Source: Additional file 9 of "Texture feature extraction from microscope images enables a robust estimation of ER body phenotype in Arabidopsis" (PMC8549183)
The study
The authors develop an image-analysis method to measure the shape and movement of ER bodies, spindle-shaped compartments about 5 to 10 µm long derived from the endoplasmic reticulum, in Arabidopsis thaliana seedlings. They compare wild type with several ER body-related mutants.

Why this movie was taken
It is the wild-type (GFP-h) example in the set of time-lapse movies, one per genotype. It shows the surface epidermis of a cotyledon expressing ER-targeted GFP, with cell walls stained by propidium iodide, by confocal microscopy. Each frame is a processed maximum contrast projection of a z-stack (2 µm slices). Red: cell walls. Green: ER bodies at the current time point. Blue: ER bodies at time 0, added by the authors as a position reference; green over blue looks cyan. Single panel, 10 frames, no printed clock or scale bar. The related figure describes a time-lapse over 10 s; whether this applies to the whole movie is unsure. Seedling age (5 or 7 days) and objective are not stated for this movie.

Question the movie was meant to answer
How do the positions of ER bodies at each time point compare with their positions at time 0 in wild-type cells?

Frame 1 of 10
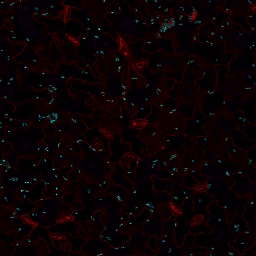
The cotyledon epidermis here is a sheet of interlocking, lobed pavement cells, their walls outlined by propidium iodide, with stomatal guard-cell pairs standing out as small, strongly stained ovals. Inside the pavement cells, ER-targeted GFP accumulates in ER bodies, which appear as short rods scattered across the tissue. From other work, these bodies are a specialised domain of the ER that stays continuous with the rest of the network (PMC3947992). They store β-glucosidases such as PYK10; when a herbivore breaks the cell, the enzymes meet glucosinolates held in the vacuole and release toxic products (PMC6959254). A large central vacuole normally presses the cytoplasm into a thin peripheral layer and a few strands, which probably explains why many ER bodies lie near walls. Myosin XI motors working on actin normally drive most ER movement in plant cells (PMC7606470).

The experiment asks how far wild-type ER bodies travel from their starting places. This is the starting state: current and reference GFP signals coincide essentially everywhere, so no displacement can be read yet. ER bodies are mostly separate, but a few cells hold dense, mesh-like groups, perhaps ER gathered around a nucleus or in thicker cytoplasm; the projection could also stack bodies from different depths. The core of the largest group, near an upper stoma, also coincides with a spot of signal in the wall-dye channel, so something other than ER bodies may lie there. Later separation from the reference, against steady walls, would show organelle transport.

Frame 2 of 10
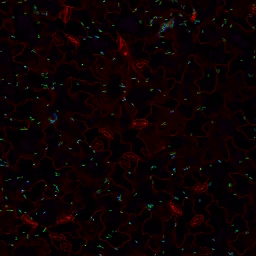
The pavement cells are actively transporting their ER bodies: within one interval many GFP-filled rods occupy places that were empty at the start, while walls and stomata hold still, so the organelles moved and not the tissue. Only about a third of the starting sites still hold a body, where chance alone would give about 4%. Movement is uneven. Some bodies, including a hook-shaped pair near a stomatal complex, still overlap their starting positions, while others nearby have shifted or gone. That patchiness argues against one uniform flow and fits myosin XI pulling ER along particular actin bundles while bodies in quieter cortical cytoplasm stay put, though neither motor nor actin is labelled.

The dense group on the left has lost the chain beside it and the upper half of its base, but the lower half stays occupied, so it probably combines a mobile fringe with a better-held part; bodies leaving the imaged depth would look similar. A long straight streak beside a wall may be a body moving during the scan, or several end to end. Most isolated sites that were vacated show no clear reference signal, so displacement is safer to judge against the first frame itself.

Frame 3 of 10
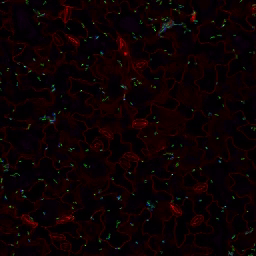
The pavement cells keep redistributing their ER bodies, and pausing now looks temporary for some of them. The hook-shaped pair near the stomatal complex, which had held its starting position, has left. A body now lies against the wall of a small, round stomatal-lineage cell nearby, at a site that was occupied at the start but empty one interval ago, so overlap with time 0 here means return or replacement and not anchoring. Walls and stomata remain fixed. This fits bodies switching between held and carried states, probably as they engage or lose moving ER and actin tracks, although identity cannot be followed securely across such large steps.

The chain beside the left dense group has refilled to about its starting amount, while the signal over the base has hardly changed. That supports a fringe of passing bodies exchanging beside a steadier part, perhaps in thicker cytoplasm around a nucleus, though a return into the imaged depth is possible. The largest group, near the upper stomata, stays in place while a line of signal now extends from its side toward the neighbouring stoma, perhaps along a cytoplasmic strand.

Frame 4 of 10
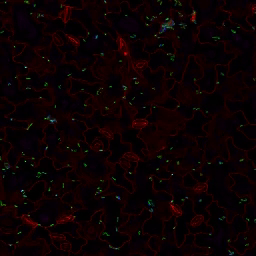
The pavement cells continue to mix their ER bodies, but the cells also keep small local stores that outlast the traffic through them. In the left dense group, the refilled chain on its flank has lost about a third of its signal and the upper part of the base is now empty, while the lower part still holds bodies. This extends the picture of exchange: a site that retains ER, perhaps thick cytoplasm near a nucleus, with individual bodies passing by. At the largest group the side line has broken into separate short bodies and the core remains. The arm pointing away from the neighbouring stoma is beginning to empty and a little signal is appearing on the opposite flank, so the group may be starting to shift its mass around its core.

Bodies in neighbouring cytoplasm behave differently. A paired body beside a wall has left, whereas a rod near another wall stays put but now looks longer and straighter, perhaps by turning into the imaging plane or aligning with a second body; growth this fast is unlikely. Several bodies line a curved wall lobe, consistent with confinement to the thin cortical layer.

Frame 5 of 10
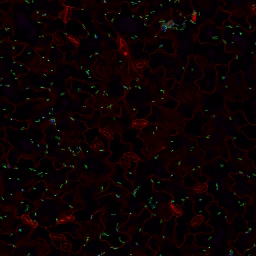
The pavement cells go on exchanging ER bodies between sites, and even apparently held ones can be released. The long rod near a wall has gone, leaving only a shorter body close by, so its earlier length was more likely a brief alignment or a tilt than a lasting change. In contrast, the body beside the small, round stomatal-lineage cell has now kept its regained site for three frames. Another, in the pavement cell below it, has kept a site that was empty at time 0, so bodies can park again after travelling.

The left dense group still holds its lower base, with little change in total signal there, while separate bodies have appeared around and below it. This supports a retained local store with traffic beside it, though exchange within the store would not be seen. A new elongated gathering has formed in a central cell. The largest group keeps its core and has a loose mesh toward the neighbouring stoma; its far arm keeps thinning as the opposite flank fills, so that group is being reshaped steadily. Probably, uneven actin-based transport repeatedly gathers and disperses bodies at its margins.

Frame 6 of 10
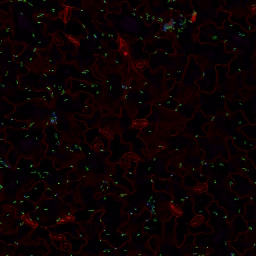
The pavement cells are dispersing some gatherings of ER bodies while rebuilding others, so much local crowding looks like a passing product of transport. The elongated gathering in the central cell has broken up within one interval, leaving only a short patch of signal to one side, and the bodies that lined a curved wall lobe below it have mostly gone. Nearby, a loose ring of small bodies has appeared over a site that also held bodies at time 0. It may surround a nucleus or lie in thicker cytoplasm, but neither is labelled.

In the left dense group, signal has risen over the base, mainly in its upper half, while the bodies on its flank have left. The lower half stayed occupied throughout, so bodies are rejoining a retained site, or re-entering its depth. A slanted rod has also reappeared beside the wall where the earlier long rod had gone, so that place too can be revisited. The body beside the stomatal-lineage cell and the parked one below it stay almost in place, so local anchoring or weak flow probably coexists with rapid transport in the same tissue.

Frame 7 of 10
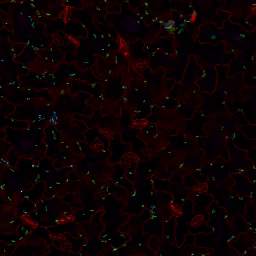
The pavement cells are still moving ER bodies in local streams, and this interval shows signs of linear tracks. At the left edge of the tissue, a clump of bodies has been replaced by a straight row, and in an upper pavement cell a loose arc has formed as bodies disappear from nearby walls. Rows and arcs fit transport along actin bundles in thin cytoplasm, although actin is unlabelled and individual bodies cannot be matched.

The left dense group still holds bodies over its base, and a small set is back at the starting place of its side chain, which was empty one interval ago. This strengthens the idea of a revisited flank beside a held base, so overlap with time 0 can mean return as well as immobility. The ring in the central region is looser. The largest group keeps its core, but its far arm has lost more than half its remaining signal while a patch on the other flank has grown, so bodies may be shifting around a stable centre. The body beside the stomatal-lineage cell has slid a short way along the wall and another at a wall bend below has barely moved, so slow and fast cytoplasm still coexist.

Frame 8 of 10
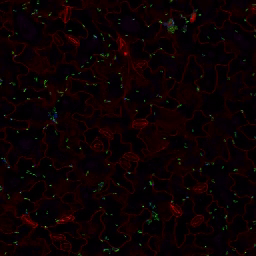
The pavement cells quickly take apart the linear arrangements of ER bodies and build others, so these rows look like passing traffic. The row at the left edge is reduced to short pieces, largely near reference signal, and the upper arc has dispersed, while a slanting chain has appeared in a cell near the upper stomata and another row in a lower-left cell. This fits carriage along changing actin tracks, though convergence from several directions could look the same.

Crowding is being remodelled too. The far arm of the largest group is now empty and its mesh toward the stoma has thinned, while the patch beside its core persists and has grown slightly, completing a gradual shift of signal from one flank to the other. The left dense group holds its base as the set beside it leaves, and a lower-central group has gained bodies along its lower side. These could be inward traffic, or bodies entering the imaged depth. The body beside the stomatal-lineage cell has slid a little farther, leaving its starting site empty, whereas the parked one below remains, so retention is probably loose and local, not permanent anchoring.

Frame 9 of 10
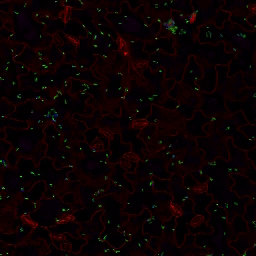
The pavement cells keep their ER bodies turning over, again dissolving gatherings within one interval: the slanting chain near the upper stomata has broken into scattered bodies, the lower-central group has largely emptied, and a loose new group has formed in a cell below the former chain. Rapid assembly and loss at different sites fits local, actin-guided streaming better than slow diffusion, though tracks remain unlabelled.

In the left dense group, bodies now curve around a signal-poor centre, with reference signal at its flanks. That modestly favours bodies circulating around an obstacle, possibly a nucleus, but a chance arrangement is possible. The largest group keeps its core while its compact patch has grown and spread sideways, so its edge changes faster than its centre.

A body at the wall bend overlaps its starting position, but that site stood empty in frame 2, so this is renewed occupancy and not unbroken anchoring. The parked body's site below the stomatal-lineage cell is now empty, and two bodies lie nearer to that cell, while another sits farther along its edge. Even slow-looking bodies are therefore released or replaced.

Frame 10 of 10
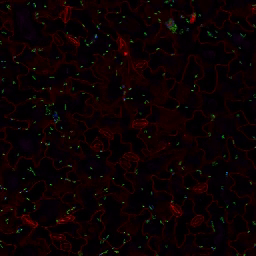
The pavement cells end the movie still carrying ER bodies, and sites can lose and regain them. A body again lies at the starting site beside the stomatal-lineage cell, which had been empty for the two preceding frames, and the place farther along that cell's edge is now vacant. A pair lies just below, and a body is back near the parked site. These may be short slips or replacements, since identities are uncertain. A body also lies close to the starting position at the wall bend.

The curved arrangement in the left dense group has opened into a cluster of small bodies to one side and a thin fringe around exposed reference signal. This weakens my suggestion of steady circulation around a nucleus. The largest group has lost its sideways spread but keeps its core, the group at the left edge of the tissue has nearly vanished, and a branched chain has formed in a lower-left cell.

Against fixed walls, only about 8% of starting sites hold a body, about twice the chance level, consistent with active, probably actomyosin-driven transport alongside limited local retention or return. The overlay shows redistribution, but not individual paths or speeds.

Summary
Cotyledon pavement cells store defence enzymes in ER bodies (known from other work) and move them through thin cytoplasm around the vacuole. Other studies attribute ER movement mainly to myosin XI on actin (PMC7606470); neither is labelled here. No clock is printed, so I give times as frames; the whole series may span about 10 s.

At frame 1, current and reference signals coincide. By frame 2, only about a third of the starting sites still held a body while walls and stomata stayed fixed, so the organelles moved within intact, stationary cells. Through frames 3–6, bodies paused, left and parked again, and loose gatherings formed and dispersed. In frames 7–9, rows, arcs and chains appeared and broke up within about one interval, consistent with local streaming along tracks. The left-hand group kept bodies over its lower base while a chain beside it came and went. The largest group, near an upper stoma, kept its core but shifted its signal gradually from one flank to the other in frames 4–9. Turnover did not slow: from each frame to the next, only about 25–35% of sites stayed occupied.

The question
Largely answered for populations, not for individual bodies. The share of starting sites that hold a body falls from about 34% at frame 2 to 25% at frame 3, 11% at frame 6 and 8% at frame 10, where chance gives about 4%. Positional memory is therefore almost gone by the end, and fixed walls rule out tissue drift. No isolated starting site was occupied in all ten frames, but vacated ones were reoccupied more often than control sites (roughly 3–12% against 2–4% per interval). A match can thus mean return or replacement, as at the stomatal-lineage cell (empty in frames 2, 8 and 9) and the wall bend (empty in frame 2). Most vacated isolated sites show no clear reference signal, so the comparison rests on frame 1 itself. Bodies cannot be followed securely, and some may change depth, so paths and speeds are not resolved.

In the mutant movies the same measure falls to a similar 8–11% by their tenth frame. The one filed as *meb2-1* starts higher (73% at the second frame) and shows only about 26 large bodies. Reduced number and elongated shape are reported for *leb* seedlings (PMC3947992), so the match of file to genotype should be checked. With one movie each, unknown intervals and different body sizes, this is not a test of genotype.

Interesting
1. The largest group keeps its core while an arm on one side empties and a patch on the other fills (frames 4–9). Bodies may circulate around thick cytoplasm or a nucleus. I am confident of the persistence and the shift, but not of the cause, because a fixed spot in the wall-dye channel coincides with the core and could be another structure or autofluorescence. A nuclear marker, an unlabelled control and photoactivatable ER-GFP would show what holds the core and whether its bodies exchange.

2. The left-hand group holds its lower base while its upper half empties by frame 4 and partly refills, and its side chain comes and goes at frames 2, 3, 6, 7 and 8. This could be a junction of cytoplasmic strands that traps passing bodies. My confidence is moderate, because movement in depth could mimic it. Fast volumetric imaging with an actin marker, with and without latrunculin B or in myosin XI mutants, would test this.

3. Most guard cells show few or no clear ER bodies, whereas neighbouring pavement cells have many; the stoma beside the largest group is an exception, with GFP signal over it in every frame. Guard cells may make fewer, the wall stain may hide them, or that signal may belong to an overlapping pavement cell. My confidence is low to moderate. Single-plane imaging without propidium iodide, plus a cell-type-specific PYK10 reporter, would distinguish these.

